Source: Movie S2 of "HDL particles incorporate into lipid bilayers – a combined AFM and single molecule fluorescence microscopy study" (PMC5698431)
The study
The authors use atomic force microscopy (AFM) and single molecule fluorescence microscopy to study how high density lipoprotein (HDL) particles interact with synthetic lipid membranes. There are no cells in this experiment.

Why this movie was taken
HDL reconstituted from human plasma HDL and loaded with a fluorescent lipid probe was covalently linked to an AFM tip. The tip was lowered onto a glass-supported DOPC bilayer, held in contact for 500 ms and retracted, while the bilayer was imaged by total internal reflection fluorescence. Three experiments are shown, one per probe: DiI (lipophilic membrane dye), C-BODIPY (labelled free cholesterol) and CE-BODIPY (labelled cholesteryl ester). Grey levels show probe fluorescence; the tip lights up only when close to the bilayer. Recording starts during the approach, with one image every 125 ms. The experiments seem to be shown one after another in a single panel; their order and the scale are not known. Many file frames are repeats.

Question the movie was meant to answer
What happens to the fluorescence at and around the contact point as the tip approaches, touches and leaves the bilayer, and does it differ between probes?

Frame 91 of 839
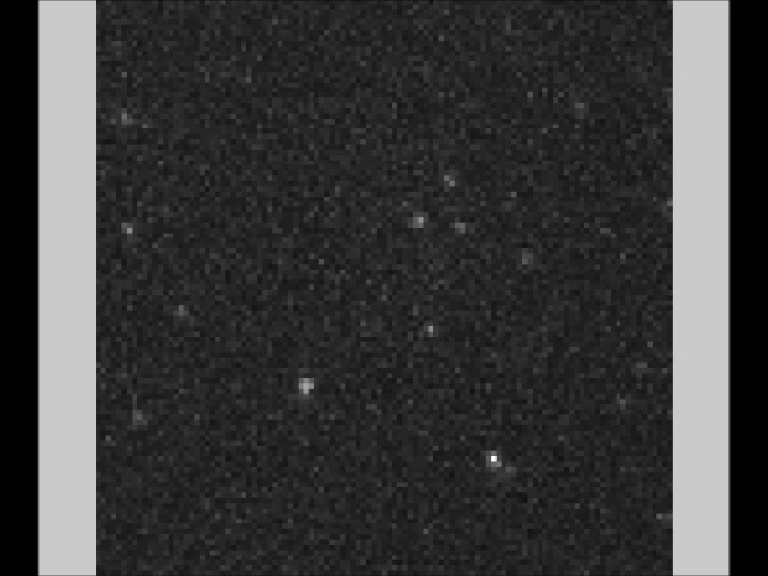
HDL is a nanometre-sized particle, roughly 10 nm across, in which apolipoproteins (chiefly apoA-I) and a monolayer of phospholipid and free cholesterol surround a core of cholesteryl ester and triglyceride. In the body it exchanges lipids with cells partly through receptors such as SR-BI, which takes up cholesteryl ester selectively, while free cholesterol can also pass without a receptor (PMC8622984). Here HDL faces only a DOPC bilayer, which is fluid at room temperature and has no protein, so any probe it hands over must pass by direct particle-membrane contact. Labelled lipid that inserts should diffuse sideways at a few µm² per second (2-3 for the related dye DiD in a supported bilayer, PMC4704007), whereas lipid kept by the particle should leave with the tip. The amphiphilic probes, DiI and C-BODIPY, probably sit in the HDL surface and CE-BODIPY mostly in its core, so comparing them asks which compartment can exchange.

A card names the first probe as DiI. As this recording opens, the bilayer shows no sign of bulk transfer: it is dark apart from about a dozen sparse, near diffraction-limited spots, with no halo of spreading probe. The tip is probably still approaching, largely beyond the evanescent field. The spots may be single probes or small labelled particles already at the membrane or glass; their unequal brightness fits differing dye numbers or motion during exposure. One image cannot show which are mobile, or whether one is the tip.

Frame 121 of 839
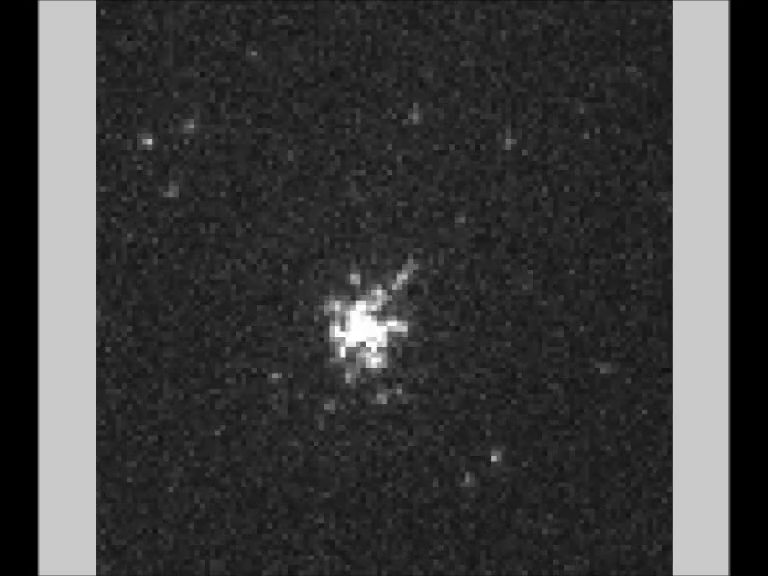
The HDL on the tip has reached the bilayer, and labelled lipid is apparently passing into the membrane during contact. A compact spot appeared first, probably as the particle entered the evanescent field or touched. It then brightened abruptly and widened into a ragged patch, with separate spots beside it and a short streak at its edge. A tip simply pressing closer could brighten the centre, but the changing lobes and detached spots fit better with probe molecules inserting into fluid DOPC and diffusing outward, the streak perhaps being a molecule moving during one exposure. With no receptor present, direct contact seems sufficient for this transfer.

The saturated centre may combine probe still in HDL with probe newly in the bilayer; retraction should separate the two. The signal suggests many dyes, possibly from more than one particle.

Most of the sparse spots noted earlier shifted between images, so they are probably mobile probes already in the bilayer rather than fixed particles, although one lingered in place.

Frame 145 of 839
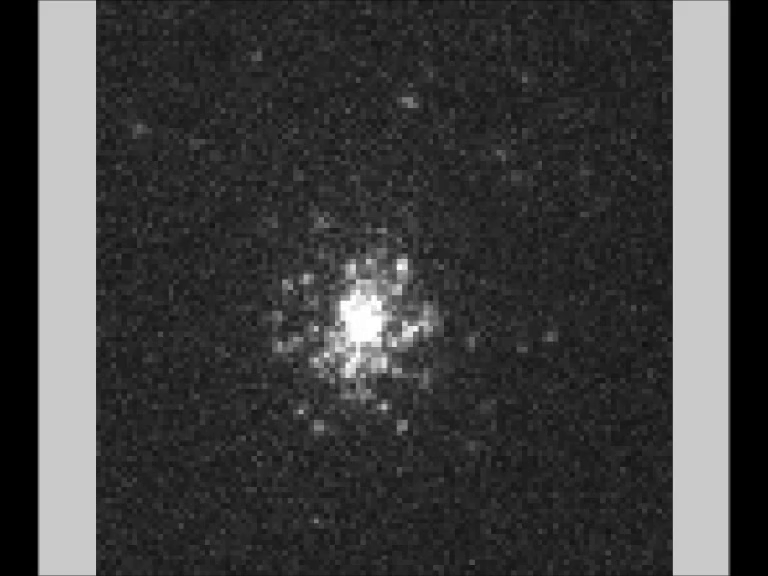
HDL-derived DiI is now clearly entering the bilayer and spreading through it. Probe that was confined to a ragged patch around the contact has become a halo about one and a half times as wide, extending on all sides and breaking up into separate spots at its edge, while the total signal has nearly doubled. These spots rearrange in every image, and the earlier streak vanished at once, as expected of individual probes diffusing in fluid DOPC. Pressing the tip closer would not produce such outlying, mobile spots, so this strengthens the case for transfer.

The saturated centre persists with little change in size while the halo grows. A single brief release should flatten and dim, so HDL is probably still feeding lipid into the membrane, though saturation hides any modest loss. At 125 ms per image, this growth took about 1 s, and the contact point has been lit for about 1.75 s, longer than the nominal 500 ms hold. That time includes approach through the evanescent field, and a particle may also have stayed on the bilayer; no departure is visible yet.

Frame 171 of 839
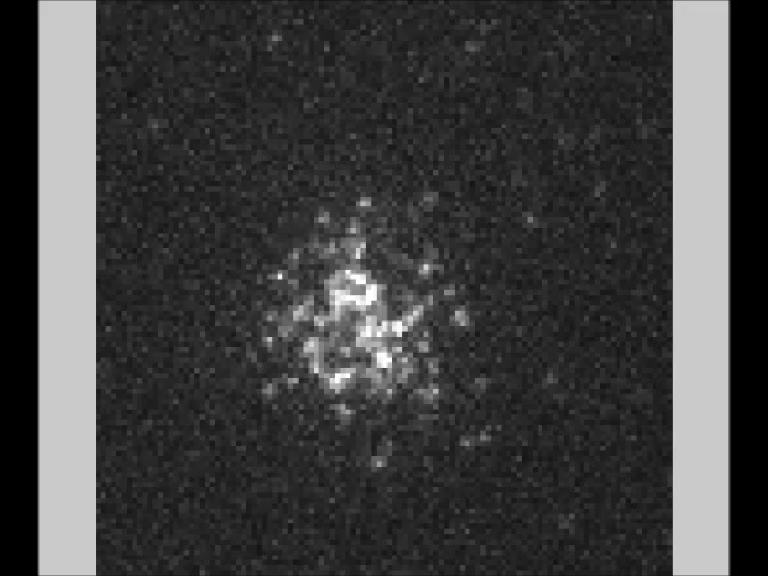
HDL has stopped feeding the contact point, and the DiI it delivered remains in the bilayer. For about the first 0.75 s the centre stayed saturated and the total signal kept rising, by roughly a fifth, so probe was probably still entering from the particle; some of the rise could be probe emerging from the saturated centre, whose true brightness is hidden. The centre then broke up over about three images, leaving a loose cloud of spots, and the total signal stopped rising as the centre was lost. This fits a source that was removed or ran empty after about 2.5 s.

The tip has probably retracted beyond the evanescent field, although a particle emptied of probe would look the same. Loss of the source took only a modest part of the total signal, so most of the visible probe seems to have been transferred.

The cloud's outer edge advanced only modestly while its interior thinned, as expected for diffusion from a finite deposit. The changing arcs and clumps are probably chance crowding, since pure DOPC forms no domains.

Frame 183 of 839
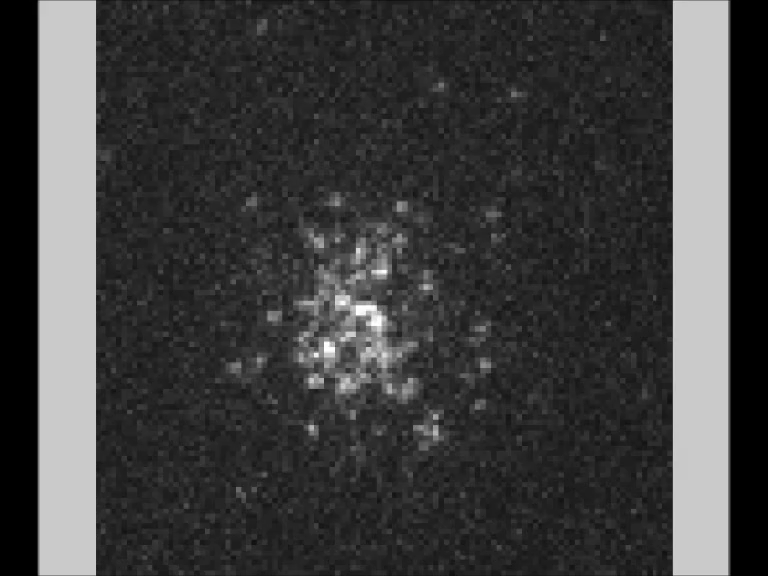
The delivered DiI is now simply relaxing by diffusion in the DOPC bilayer, with no sign of renewed supply. No lasting saturated source returned at the contact point. Over about 0.5 s the deposit kept rearranging from image to image, lost about a sixth of its signal, and gave up more isolated spots around its edge, while its outer limit barely advanced. That slow growth is expected because diffusive spread scales with the square root of time, so a cloud that is already wide expands ever more gradually. The loss of signal, with the whole cloud still inside the field, points to bleaching.

The densest region is still near the middle, as it should be after release from one small site, and gaps between spots fill and reopen elsewhere, so they are chance spacing of probes rather than a lasting footprint. No bright spot stays fixed at the contact, arguing against a heavily labelled HDL left behind. A small cluster at the edge lingered across two images, perhaps by chance or brief pinning.

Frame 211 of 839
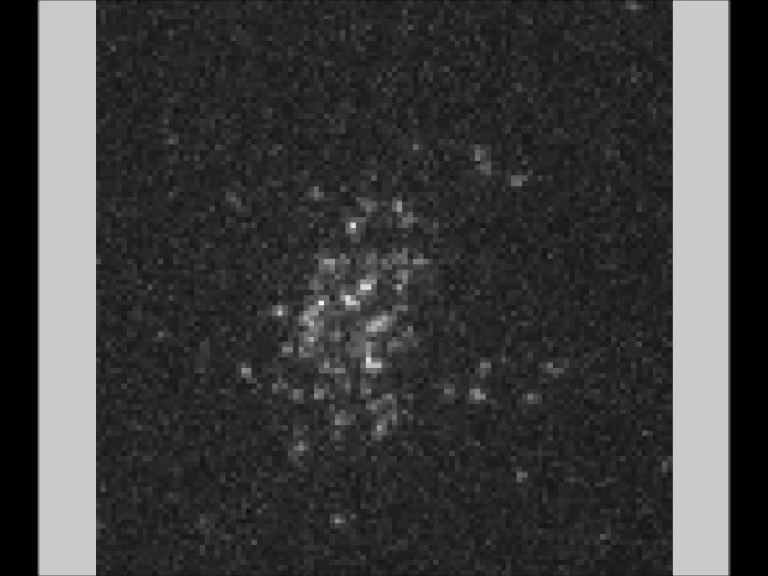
The DiI handed over by HDL is still thinning out in the bilayer with no new supply: over about 1.2 s the dense middle of the deposit lost brightness and opened into more separate spots that rearrange in every image. Nothing returned to feed the contact point, and no bright spot stayed there, so the delivered probe is still best explained as mobile molecules in DOPC.

Dilution cannot account for the fading. The signal summed over the whole deposit fell by about two fifths, and spreading within the field would leave that sum unchanged, while the cloud widened by only about a tenth. Bleaching is therefore probably the main loss, with a few probes wandering away. Since the source disappeared the total has halved in roughly 1.6 s, which means HDL must earlier have supplied probe faster than it bleached.

The dense region is longer than it is wide in most images, whereas a small deposit in a uniform fluid should become round. An extended contact area or local hindrance by the glass might explain this, but chance crowding is not excluded.

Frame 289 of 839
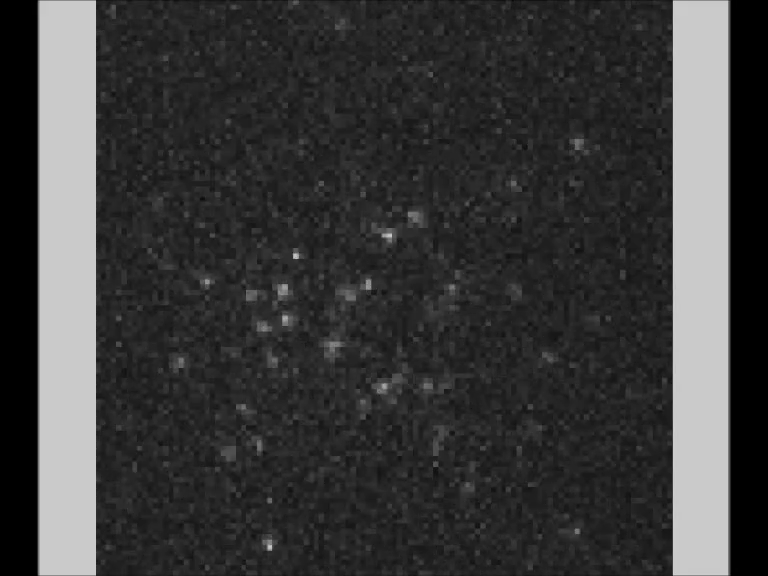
The DiI that HDL delivered has gone, over about 3 s, from a crowded deposit to a sparse population of separate probes in the DOPC bilayer. The dense middle opened up progressively, and by the end some two to three dozen resolved spots are scattered over a wider area, still denser around the contact than before the tip arrived. The contact point gained no new source.

The remaining spots are nearly as bright individually as many in the earlier cloud, while their number has dropped. Most are therefore probably single dyes or a few together, lost one by one through bleaching or wandering into the surrounding bilayer. The frames cannot separate these two losses; desorption into water should be slow for such hydrophobic lipids.

The elongated shape I noted earlier did not last: the cloud became broad and irregular, and a brief central gap refilled, so chance crowding explains it better than lasting hindrance by the glass.

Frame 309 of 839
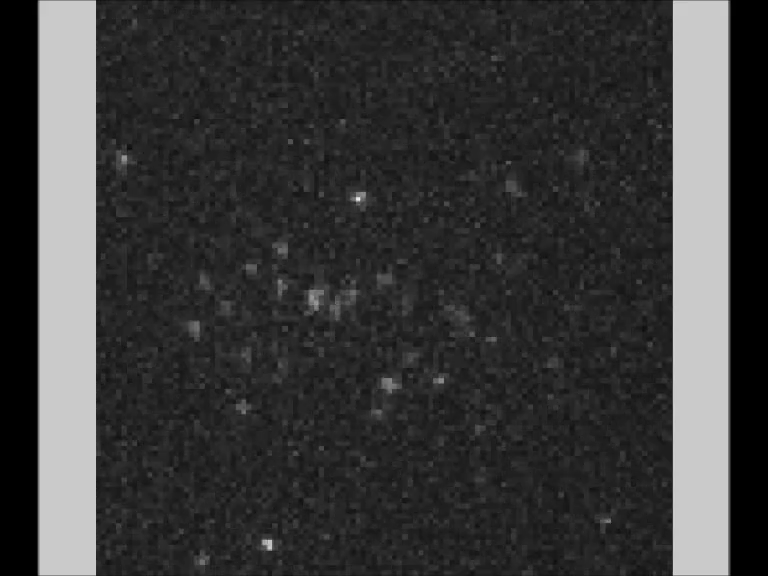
The lipid left by HDL is still wandering through the DOPC bilayer as separate probes, with no new release and only a slight further loss in number. Most spots change position from image to image, with pairs and short chains forming near the contact and dissolving within one or two images, as expected of chance encounters rather than lipid clustering.

One spot well outside the contact area is the exception. It holds its position and roughly its brightness throughout, so it is probably a dye or labelled particle trapped at a bilayer defect or on the glass. It also serves as a control: the surrounding motion is not stage drift, and the thinning is not simply loss of focus.

Closer to the contact, a spot recurs at nearly the same place but wobbles and changes shape. It could be a slowed probe, a small residual particle or successive different probes. It is too faint to suggest a large retained HDL store.

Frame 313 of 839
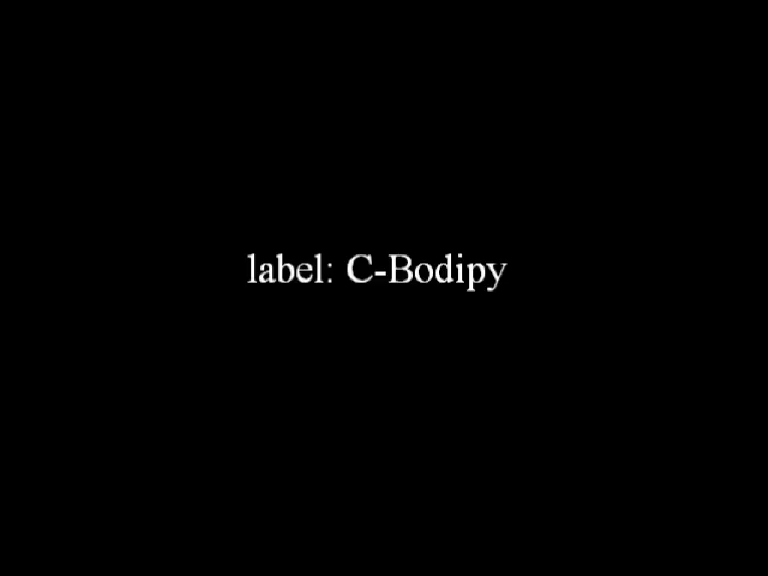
The DiI experiment ends with HDL-derived probe still in the bilayer as scattered single spots, nearly 6 s after the source disappeared and at about a fifth of the peak signal; the last image adds no new behaviour. A card then announces C-BODIPY, the labelled free cholesterol.

The next recording tests a different lipid in a fresh contact. Free cholesterol is amphiphilic, with its hydroxyl at the water interface, so C-BODIPY should lie mostly in the HDL surface monolayer, with some perhaps in the core. If direct contact lets surface lipids pass into DOPC, it should spread from the contact point much as DiI did. Cholesterol also flips between leaflets far more readily than DiI, so some could reach the glass-facing leaflet. Differences in brightness will need caution, because dye loading and bleaching may differ between probes.

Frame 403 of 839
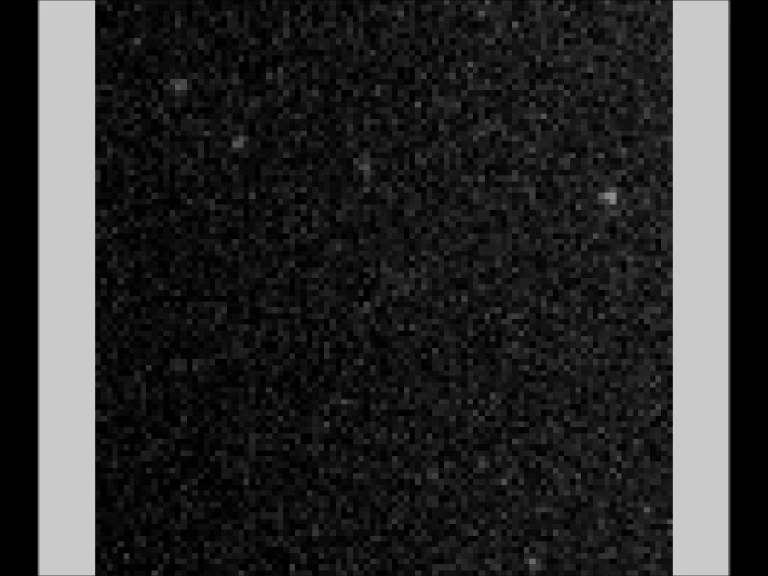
The C-BODIPY experiment has begun on what looks like a fresh bilayer, and HDL has not yet visibly delivered any cholesterol probe. The membrane shows only about four or five faint, near diffraction-limited spots, with no bright source or spreading cloud, so the tip is probably still approaching beyond the evanescent field. The spots may be stray C-BODIPY molecules, labelled particles or fluorescent impurities, and a single image cannot show whether they move.

This gives the baseline for judging transfer: a new source, then many mobile spots around it, would be well above what is present now. Camera noise is more prominent than in the first recording, probably because the display was stretched for a weaker signal, so brightness should not be compared directly between probes. The gentle background rise toward one side is more likely uneven illumination than a gradient of lipid, which diffusion in fluid DOPC would tend to erase.

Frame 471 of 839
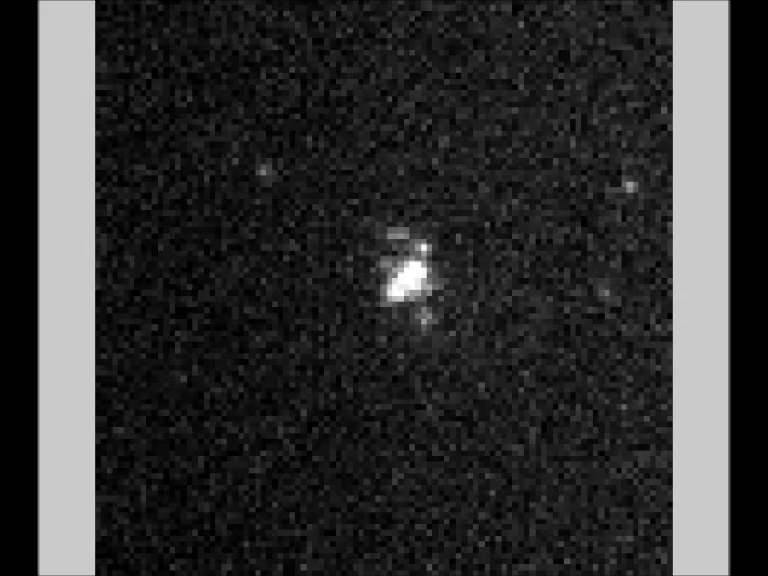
HDL carrying C-BODIPY has reached the bilayer, and labelled cholesterol is apparently now passing into it. The two steps separate more clearly than with DiI. A faint spot first appeared at the future contact point, brightened in place over about half a second until it saturated, and then stayed compact for about another second, as expected of particle-bound probe held within the evanescent field. The signal then abruptly doubled and elongated, and from the next image it had side lobes and separate spots that rearranged each time. Deeper descent would brighten a fixed spot but not scatter probes sideways, so direct contact probably lets cholesterol insert into fluid DOPC without a receptor, much as DiI did. The long compact phase suggests that HDL can be very near the membrane without visibly releasing its cholesterol, though contact itself is not marked.

The saturated centre may still combine probe in HDL with probe in the membrane, and nothing yet shows the tip leaving. Most stray spots moved or came and went, but one far from contact vanished for about 0.6 s and returned in place, perhaps a pinned, blinking dye.

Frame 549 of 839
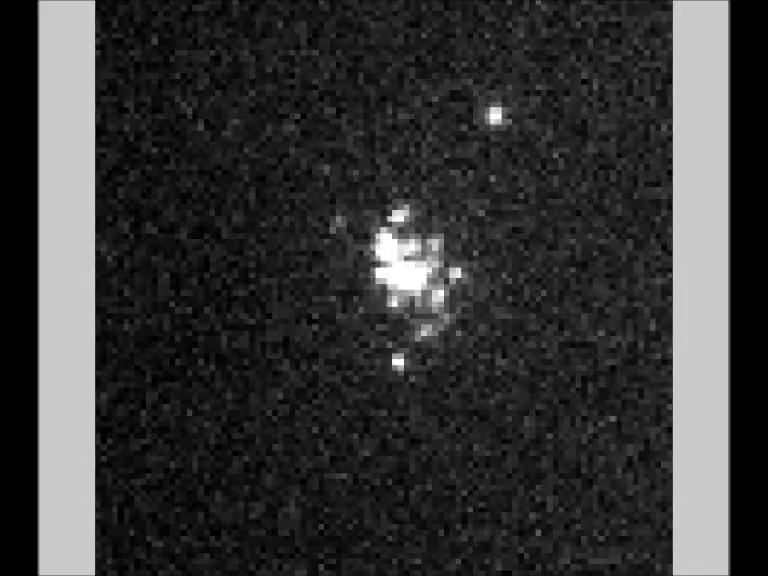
HDL is now delivering labelled cholesterol in at least two phases: a modest leak, then a much larger release. For about 2.5 s the contact kept a compact bright source while only a few to a dozen or so C-BODIPY spots surrounded it, rearranging in every image, and the total signal fluctuated without a trend. Spots freed at the start should wander off or bleach, so a steady handful suggests that probe kept escaping from the particle about as fast as it was lost. Then, over the last six or so images (about 0.7 s), the total signal roughly doubled and the deposit widened into a large, lobed patch with detached spots on several sides.

Spreading of the earlier deposit cannot explain this, because the total signal rose too. Firmer contact, a second particle on the tip engaging, or disruption of the HDL surface could each have released more cholesterol; the frames cannot separate them. The rise lasted about as long as the nominal 500 ms hold, so the earlier leak may have come from a lighter touch before it, but this is a guess.

The saturated centre remains and no tip departure is visible. A bright spot that appeared far from contact during the rise cannot be traced to HDL.

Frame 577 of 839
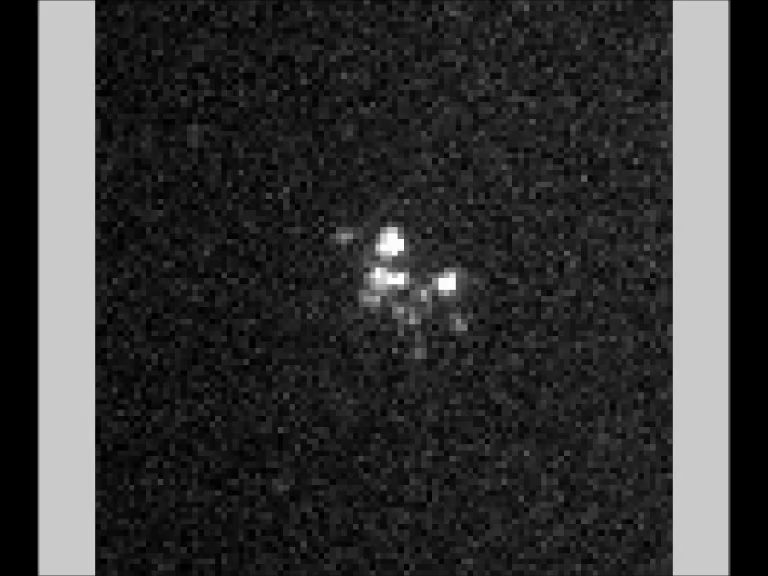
HDL has probably stopped supplying cholesterol: the contact point loses its bright source, while C-BODIPY already delivered remains in the DOPC bilayer as separate, mobile spots. The large deposit first loosened over several images, shedding spots on all sides. A compact saturated core then stood out at the contact for two images and was gone in the next, leaving a cluster of small spots. So sharp a loss could mean that the tip lifted away with some probe still in HDL, but a last small deposit dispersing, or chance crowding, would look similar.

Label is disappearing faster than it spreads. Over about 1.2 s the total signal fell by two fifths while the cloud's width hardly changed, so bleaching probably contributes. Three bright clumps end at or beside the contact; they may be chance encounters or small lipid fragments, and only later images can tell.

The bright distant spot that appeared during the large release stayed in place for several images, then smeared, moved off and vanished, like a probe pinned briefly and then freed. It is not the blinking spot noted before transfer, which lay elsewhere.

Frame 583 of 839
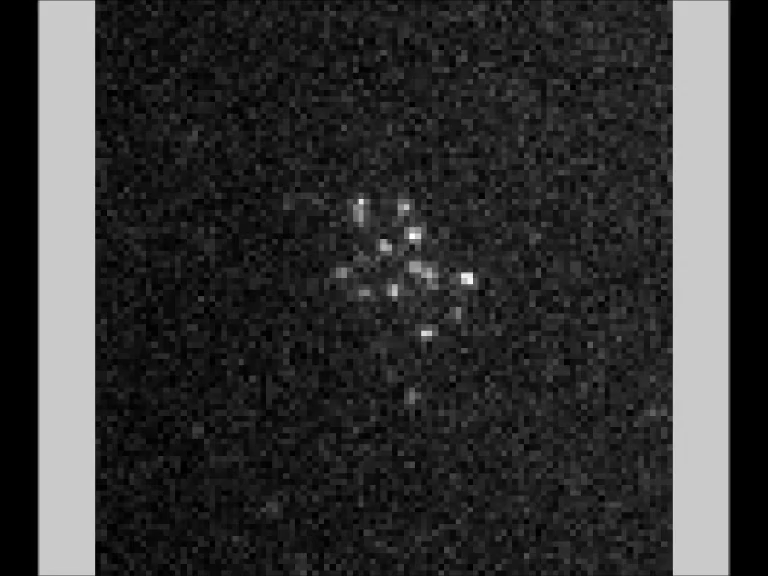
The C-BODIPY that HDL left in the DOPC bilayer is dispersing as individual probes, with no renewed supply from the particle. The three bright clumps beside the contact broke up within one image into a dozen or so small spots, and the next image shows a similar number, rearranged, mostly dimmer and slightly farther apart. Stable lipid fragments should have stayed compact, so the clumps were more likely crowded probes that had not yet separated, although a fragment merging with the bilayer at that moment remains possible.

With no bright source back at the contact, HDL has probably lifted away or emptied, while the cholesterol probe stays mobile in the membrane. The outermost spots lie farther from the contact than before, which supports diffusion, but the overall signal fell more than this modest spread explains, so bleaching probably continues. One bright spot at the cloud's edge lies in nearly the same place in the last two images; it may be briefly slowed or a different probe.

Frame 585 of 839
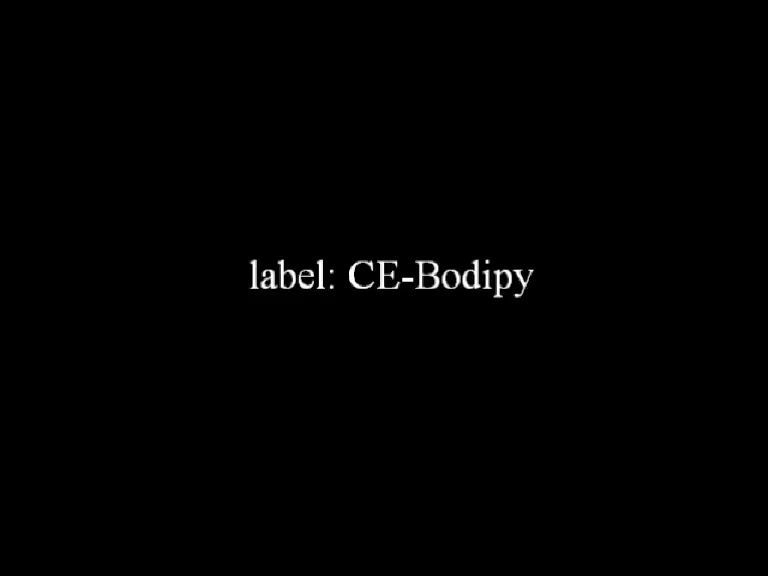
The C-BODIPY recording ends with labelled cholesterol still scattered through the DOPC bilayer as single mobile spots, only about half a second after the bright source was lost, so its later fate is not seen. A card now announces CE-BODIPY.

This last probe is the most demanding test. Cholesteryl ester has no free hydroxyl to hold it at the water interface, so it sits mainly in the HDL core, and phospholipid layers dissolve only a few mole percent of it. In the body its movement out of HDL usually relies on SR-BI or the transfer protein CETP (PMC8622984), both absent here. If contact exchanges only surface lipid, most CE-BODIPY should brighten as a compact spot and leave with the tip. A spreading cloud would suggest that the core is opened or drained, although the small surface-dissolved fraction, or a tag that alters how the ester partitions, could also release some probe.

